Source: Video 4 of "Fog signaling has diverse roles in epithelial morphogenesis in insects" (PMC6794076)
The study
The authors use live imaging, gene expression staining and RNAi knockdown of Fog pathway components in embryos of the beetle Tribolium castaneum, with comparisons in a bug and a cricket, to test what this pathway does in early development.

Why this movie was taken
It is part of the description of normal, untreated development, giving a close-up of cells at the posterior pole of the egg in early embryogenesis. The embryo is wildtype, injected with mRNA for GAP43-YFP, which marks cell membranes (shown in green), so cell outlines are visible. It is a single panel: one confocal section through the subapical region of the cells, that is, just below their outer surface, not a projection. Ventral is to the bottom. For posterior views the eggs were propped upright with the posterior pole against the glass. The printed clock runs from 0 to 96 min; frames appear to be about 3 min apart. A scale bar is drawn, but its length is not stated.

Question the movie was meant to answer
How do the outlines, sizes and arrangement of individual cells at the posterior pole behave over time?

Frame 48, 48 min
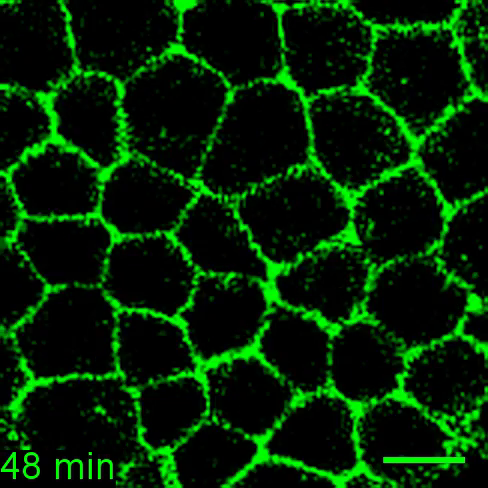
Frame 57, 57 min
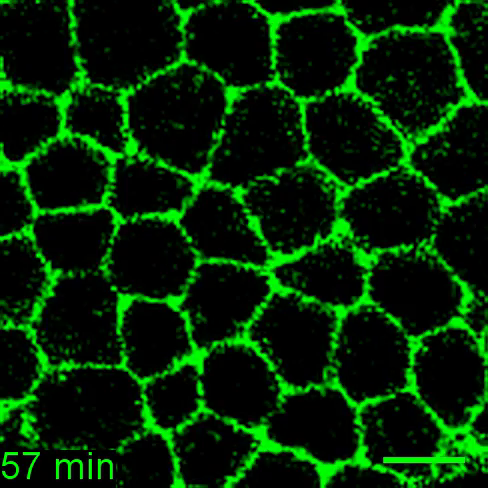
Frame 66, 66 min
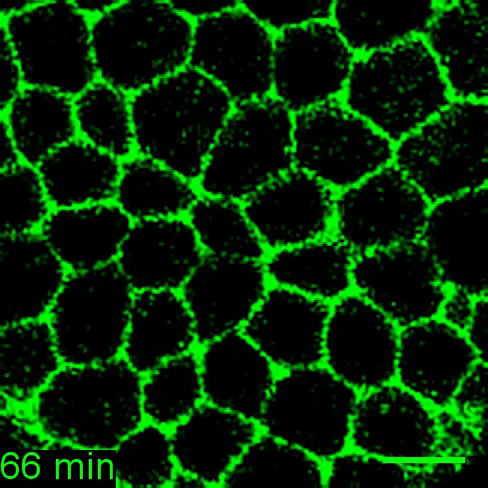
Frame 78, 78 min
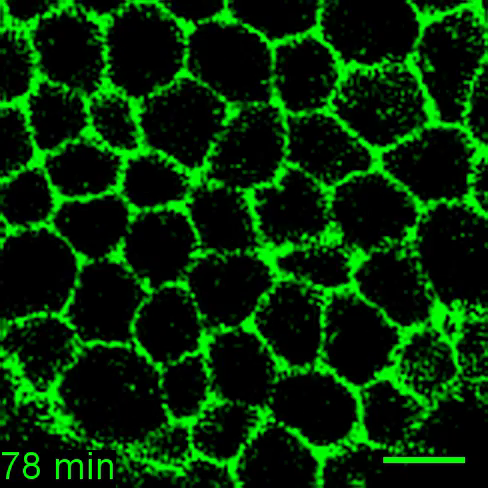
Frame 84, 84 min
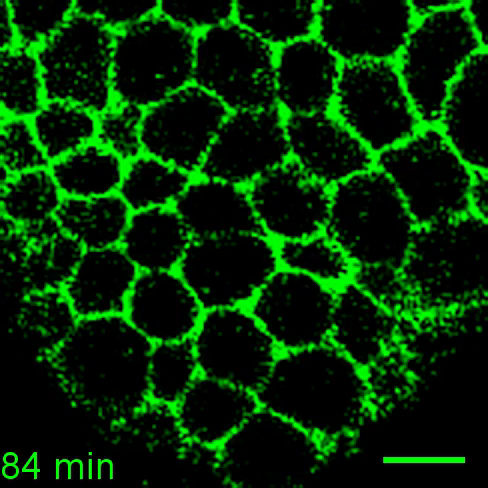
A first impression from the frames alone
Regional narrowing precedes a transverse groove by more than half an hour. Seen: six tracked cells in this patch lose about 18% of their combined area from 48 to 57 min and about 48% by 84 min, while cells just ventral of centre change little until late. At 87-93 min a band of speckled apical membrane opens through the same cells, with outlined cells on both sides. Inference: these cells mark or help make the fold. Apical constriction, apicobasal lengthening and crowding by converging tissue all remain possible, because GAP43-YFP reports neither force nor myosin.

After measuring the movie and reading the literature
Beetle egg cells narrow before the fold
In one beetle embryo a broad belt of cells at the rear pole shrinks in outline over about half an hour, and five of its eight most-shrunken cells were later seen in the band where the posterior fold opens, which is largely what the authors already say happens.

At the rear pole of the Tribolium egg a sheet of similar cells becomes a pit, and the pit a deep fold. The first reader saw six cells narrow well before a groove opened through them.

What remains untested comes first. One membrane-marked section shows neither myosin, basal area nor height, and no posterior-view knockdown movie is listed, so why the cells narrow cannot be decided here. Per-cell prediction has been counted in one embryo only.

The narrowing is real. Cells were tracked through 33 independent images. The best-matching six lost about 13% of their area from 48 to 57 min and 46% by 84 min, close to the reader's 18% and 48%. Single-step noise is about 10% per cell, so the early figure is soft. Most interiors stay dark through 75 min, so the section had not simply left those cells; a few edge cells do leave it late.

The patch is not special. Cells dorsal and to the right lose as much; a ventral-central island hardly changes. The pattern is a belt.

Does narrowing mark the cells that enter the groove? Five of the eight most narrowed cells at 72-78 min were scored in the speckled band, and all six band cells are in the top twelve of 30 (AUC 0.92; earlier control interval 0.56). Against this, cells 27, 8 and 29 narrow strongly without being scored in the band, only three of the reader's six are in it, and scoring by brightness instead of by eye gives only -0.48 at 87 min, fading to a non-significant -0.32 at 93 min. So this is an association in one embryo.

Template matching places the Video 4 field in the bottom-right embryo of Video 5, at the same clock. There a dorsal lip and side walls appear at this site at 84-99 min, then a dark cavity. The band therefore belongs to the posterior amniotic fold, and that panel is not a replicate. Of three other embryos, one is compatible, one weak and one ambiguous.

The half-hour lead is the time until the surface crosses one fixed plane. In Video 3 flattening is under way by 39-45 min and concavity by 51-57 min, overlapping with narrowing.

Constriction with columnar thickening during pit formation fits best; convergence also fits. The paper already states that cells at the pole constrict in pulses to form the pit that deepens into the fold, citing this movie. The figures opened do not plot which cells narrow or when. Constriction before invagination is known in Drosophila. What is left is a modest map and time course of a reported event.

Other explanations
1) Columnar lengthening at constant volume. FOR: tall cells before indentation in Video 3; cuboidal-to-columnar change reported in condensation. AGAINST: alone does not make a concave pit. Untested here. 50% that it gives a substantial share.
2) Crowding by converging tissue. FOR: dorsal row moves ventrally (mean y 40 to 67 px) and ventral rows dorsally (363 to 321 px), 48-84 min. AGAINST: constricting cells would pull neighbours the same way. Not separable kinematically. 20% as main cause.
3) Optical sectioning of a sinking, curving sheet. FOR: margin cells 15, 29, 31 brighten late; the ventral field goes black. AGAINST: interiors of most belt cells dark to 75 min; the same site folds in the projection. 10% as main cause before 75 min; a real contaminant from 81-84 min.
4) Speckled band is only a grazing section. AGAINST: outlined cells on both sides at 93 min and fold in the projection. 7%.
5) Narrowing is generic to the dorsal and lateral field and the band merely lies in its middle. FOR: cells 27, 8, 29 narrow equally without being scored in the band; Spearman only -0.32 at 93 min. AGAINST: AUC 0.92 against 24 cells. 35%: one embryo cannot exclude it.

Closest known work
PMC6794076 (source, passages and figures opened): the same event in the same movie, stated as pulsatile apical constriction forming the pit that becomes the fold. Left over: the per-cell area map, the spared island and the time course.
PMC6047830 (Benton 2018, passages opened): Tribolium condensation by intercalation and cuboidal-to-columnar change; supports rival 1; no posterior-pole area tracking in the passages read.
PMC8284804 (opened): Drosophila ventral furrow, pulsed constrictions before invagination in chains; same principle, different animal and furrow.
PMC8896829 (opening only): contractility needed in a priming stage before folding in Drosophila.
PMC13569860 (opening only): Tribolium gastrulation light-sheet data, stating that quantitative morphogenetic data remain limited.

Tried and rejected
Unsupervised watershed over-split noisy cells; replaced by seed propagation. Absolute area at 72-78 min did not separate band cells (p=0.21). The first relative-loss test omitted narrowed non-band cells 29 and 31; redone with all 24 others, AUC 0.93 to 0.92 at 72-78 min and 0.93 to 0.90 at 78-84. Pixel-scored outcome gives only moderate correlation, not significant at 93 min. Automatic tracking in the Video 3 projection was unreliable; area bins in Video 5 are noisy. First template match returned nothing; the rerun succeeded.

